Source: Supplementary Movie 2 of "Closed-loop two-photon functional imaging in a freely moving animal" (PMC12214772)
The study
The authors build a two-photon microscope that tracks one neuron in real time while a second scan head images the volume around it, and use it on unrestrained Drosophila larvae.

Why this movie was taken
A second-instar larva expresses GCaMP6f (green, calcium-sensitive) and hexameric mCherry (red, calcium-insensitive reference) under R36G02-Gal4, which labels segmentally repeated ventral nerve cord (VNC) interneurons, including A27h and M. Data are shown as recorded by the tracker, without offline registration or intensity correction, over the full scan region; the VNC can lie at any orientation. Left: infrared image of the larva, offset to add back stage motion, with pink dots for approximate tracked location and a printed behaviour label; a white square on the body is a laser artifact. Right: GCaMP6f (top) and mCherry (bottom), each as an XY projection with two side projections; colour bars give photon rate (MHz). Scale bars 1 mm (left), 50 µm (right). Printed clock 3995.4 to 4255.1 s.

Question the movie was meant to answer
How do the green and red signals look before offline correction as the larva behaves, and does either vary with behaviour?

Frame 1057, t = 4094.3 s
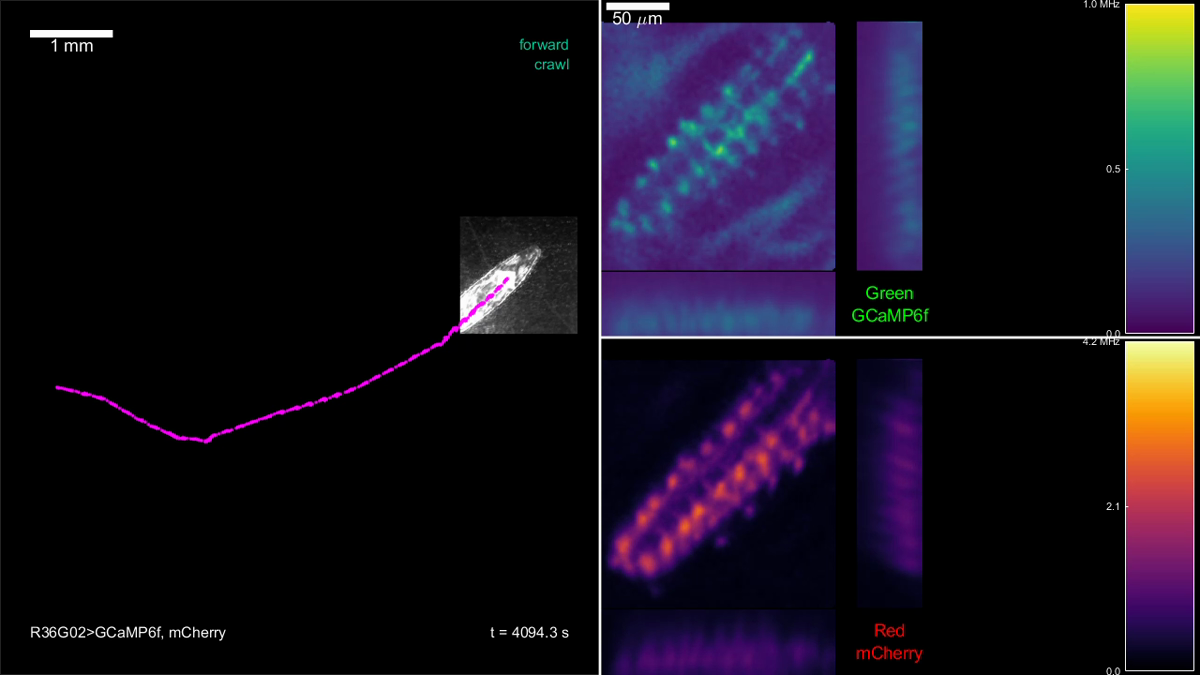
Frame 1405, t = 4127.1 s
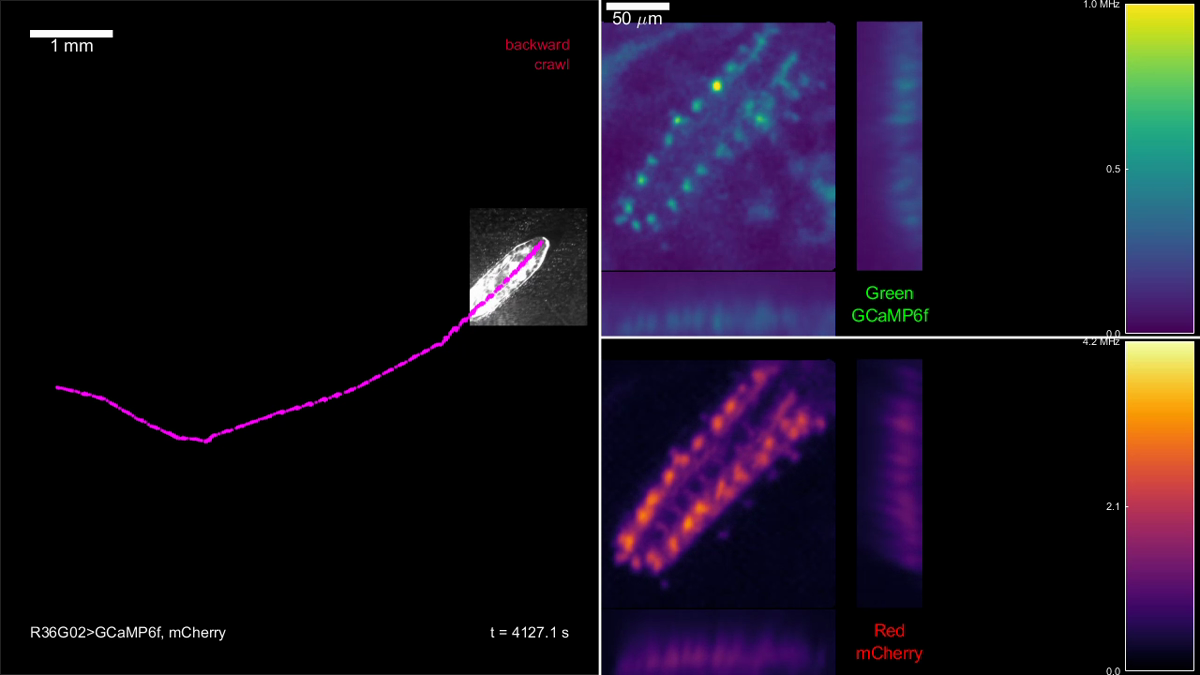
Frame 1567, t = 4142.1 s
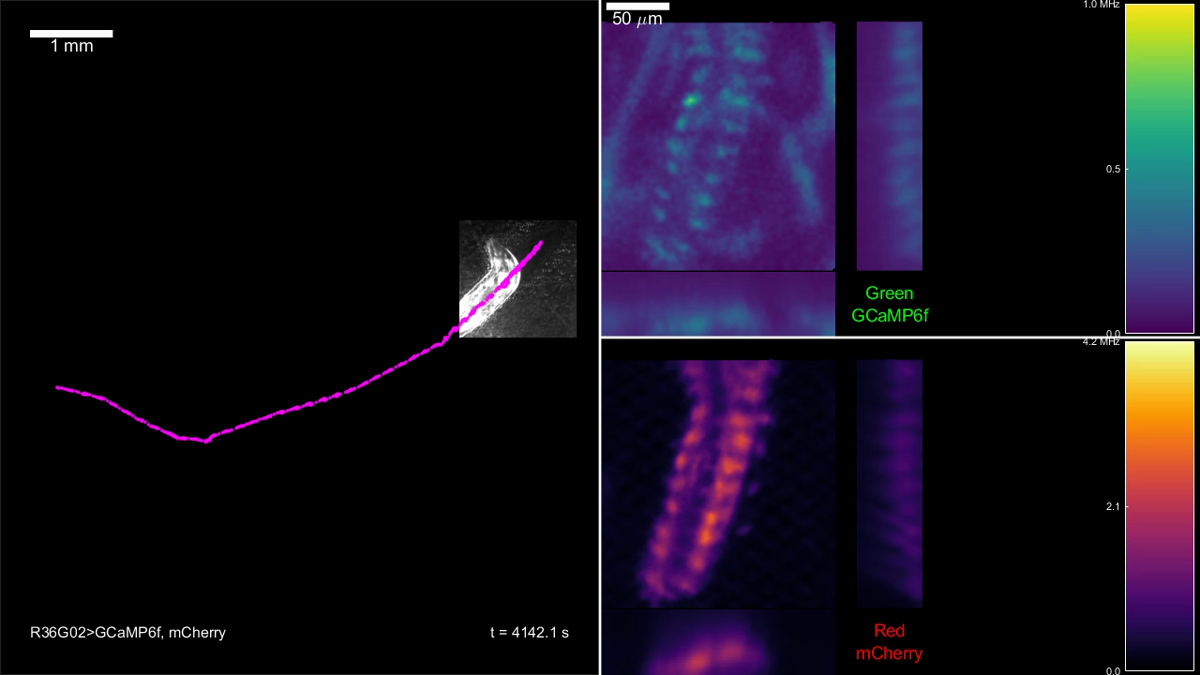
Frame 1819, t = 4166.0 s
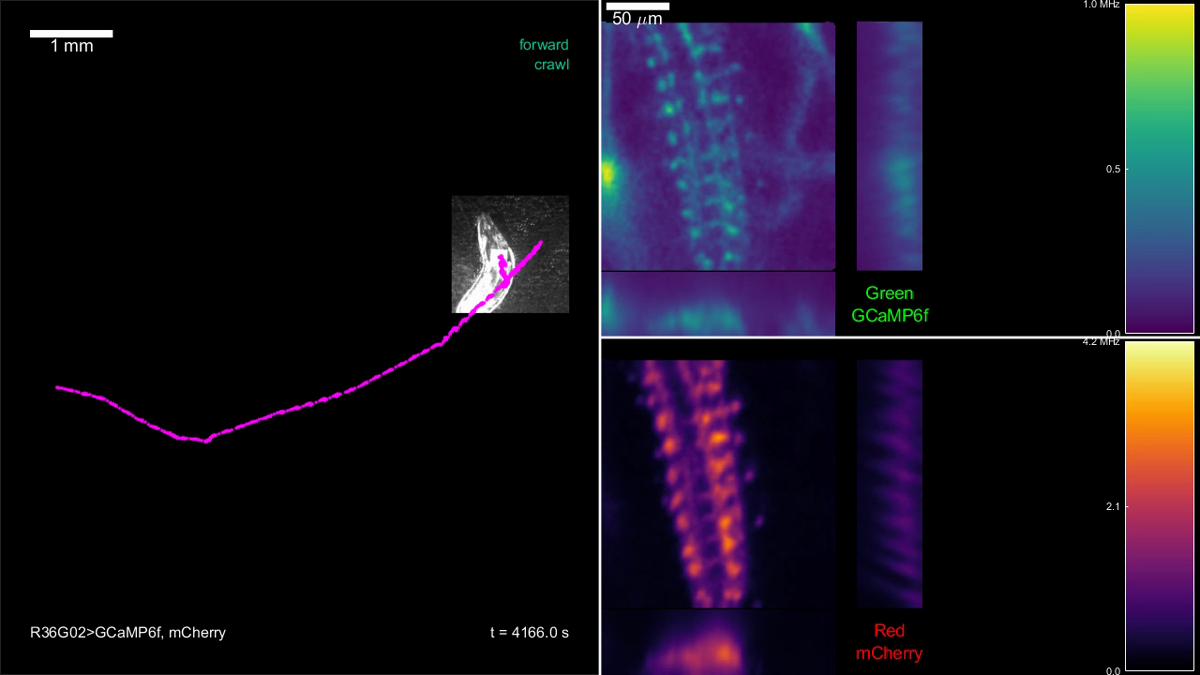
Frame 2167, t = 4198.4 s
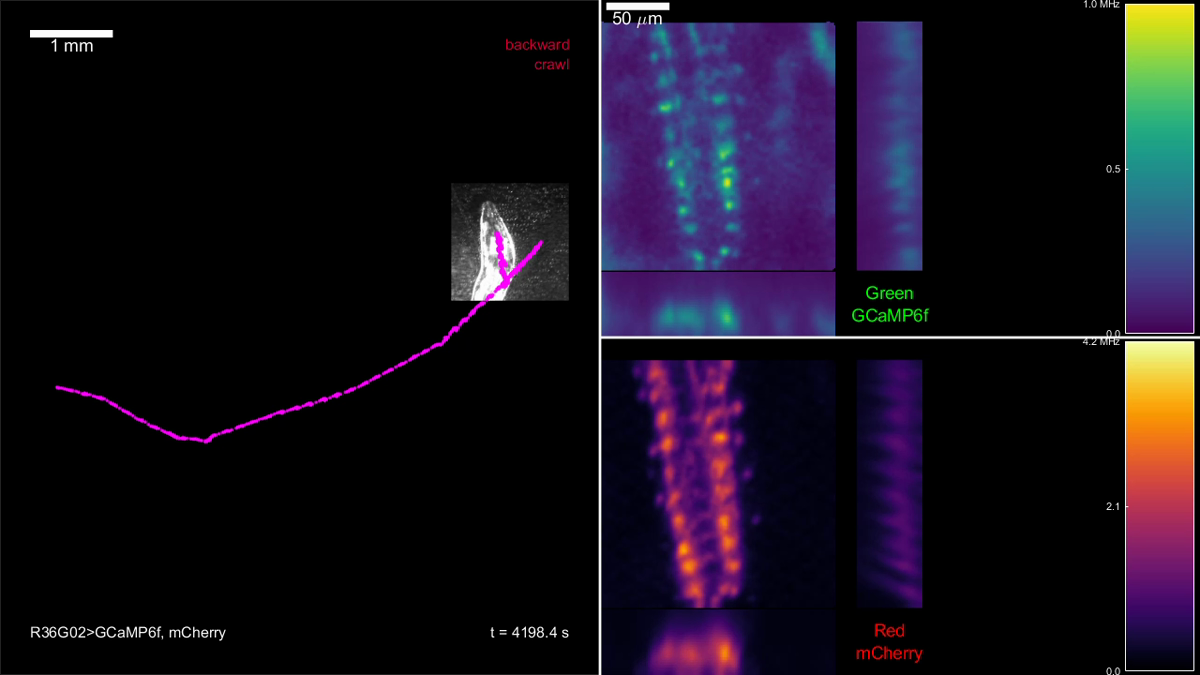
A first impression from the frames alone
Forward and backward waves use different compartments of the R36G02 population. Seen: as a forward wave passes, GCaMP6f fills both the lateral clusters and the midline bridges. Backward waves light mainly the lateral clusters, although mCherry still shows bridges at frames 2167 and 2377. Established: in isolated cords A27h is active only in forward waves (PMC4829418), and this driver also labels M and other cells. Inference: different labelled cells carry the two directions, or one cell type sends calcium into its commissural neurites only during forward crawling. The second option, direction-dependent compartments within one neuron, would be the less expected one. Alternatives are cord roll hiding the bridges and the slower backward rhythm giving weaker neurite calcium.

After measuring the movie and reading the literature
Midline rungs light up mainly during forward crawling
In one fly larva, labelled fibres crossing the nerve cord's midline carry strong calcium waves during forward crawling and only weak ones during backward crawling, while the cell clusters at the sides are active in both; the source paper already reports this and attributes it to two different cell types.

What cannot be tested comes first. No single-cell-type driver was used, no opened movie shows backward crawling with GFP, and no second GCaMP larva crawling backward is available here. Everything below describes one larva, and cell identity is inferred.

The labelled cord is a ladder: two rows of cell clusters joined by fibres crossing the midline. Forward waves light rungs and rows. Backward waves light the rows and leave the rungs dim, although mCherry still shows them. This is visible in the raw frames and in the registered version.

In 11 of 11 backward waves the bridge/cluster ratio lies below that of all 33 forward waves, including seven late slow ones. Raw, gap-subtracted and green/red ratios agree. Medians are 1.53 early forward, 1.01 late forward and 0.34 backward. Red bridge contrast is the same in late forward and backward waves. Slow rhythm does lower the forward ratio, but the three forward waves matched in period still exceed every backward wave.

Several measurements narrow this. Averaged over segments the separation is complete, but segment by segment only the second to fourth bridges separate most waves (9, 11 and 10 of 11); the others mostly overlap. Bridges are not silent in backward crawling: a weak signal runs anterior to posterior in 9 of 11 waves. Clusters are active in both directions, and their apparent backward gain shrinks to 4 of 6 segments after red normalisation, because red fluctuates more in backward crawling. The secure statement is loss of rung signal, not gain of cluster signal.

The likeliest cause is that A27h, which crosses the midline, works forward and another labelled cell works backward. A27h was forward-only in isolated cord, and the authors report the same for its somata. They name M/A19f as the backward cell. A03g, also labelled and bidirectionally active in earlier work, is the main alternative, weakened by its more ventral soma. One neuron with direction-dependent compartments is not excluded, since no forward-only cluster pixels were found, but prior A27h recordings speak against it.

The finding is not new. The source paper plots it in Figs. 2 and 3, with red controls in S1 and S2 and a forward-only GFP control in S3. Its review file describes this very movie in the same terms and sets out the same two alternatives. What remains from my work is a check against stride period.

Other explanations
1. A03g, also labelled, carries the backward wave (counted within 'different cells'): about 0.10. For: R36G02 labels A03g, and it belongs to a shared module described as bidirectionally active, which would also fit clusters active both ways. Against: the source places its somata in a more ventral plane not imaged.
2. Direction-dependent compartments within A27h: about 0.08. For: clusters active both ways; no forward-only cluster pixels. Against: A27h forward-only in isolated cord and the authors' soma recordings. Not testable in these movies.
3. Roll, focus or registration: about 0.03. For: red cluster fluctuation is larger backward (0.126 v 0.078). Against: mean red bridge contrast is equal, G/R ratios still separate 11 of 11, Figures S1 and S2 show no such red pattern. A backward GFP control is missing from what I opened.
4. Slower rhythm alone: about 0.02. For: ratio falls with period among forward waves (r=-0.70) and with time (r=-0.72), which cannot be separated. Against: all 3 period-matched forward waves exceed all 11 backward waves.

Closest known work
PMC12214772 (source, opened): same recording, same observation, same preferred explanation. Left as new: only my per-wave bridge/cluster ratio against period-matched slow forward waves, a check and not a finding.
PMC4829418 (opened, passages): A27h active only in forward fictive waves. Same direction selectivity; isolated cord, and the passages I read do not separate other labelled cells.
PMC6572865 (opened, passages): Ifb-Fwd and Ifb-Bwd are each active in one direction and share bidirectionally active targets; uses R36G02 to label A03g and says A27h is active only in forward propagation. Same kind of division of labour, different cells and a dissected preparation.
Zeng et al. (M) and Jonaitis et al. (A19f): known only through the source and its review file, not opened.

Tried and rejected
Motion or roll as the whole cause: not supported, though red cluster fluctuation is larger backward. Slow rhythm as the whole cause: not supported; only 3 forward waves are closely period-matched. Bleaching: not supported, since bridges recover after the first backward bout, but late forward bridges are weaker (0.19-0.22 in the last two waves). Gap subtraction as the cause: rejected, raw ratios also separate 11 of 11. GFP: forward midline modulation 0.19 v 0.94 for GCaMP bridges (different larva, unmatched ROIs), no backward data. Forward-only cluster pixels marking A27h somata: none found. Dropped: my first report's wording that late forward and backward waves differ clearly in every respect; single segments overlap. Searches for M/A19f found no closer open paper.

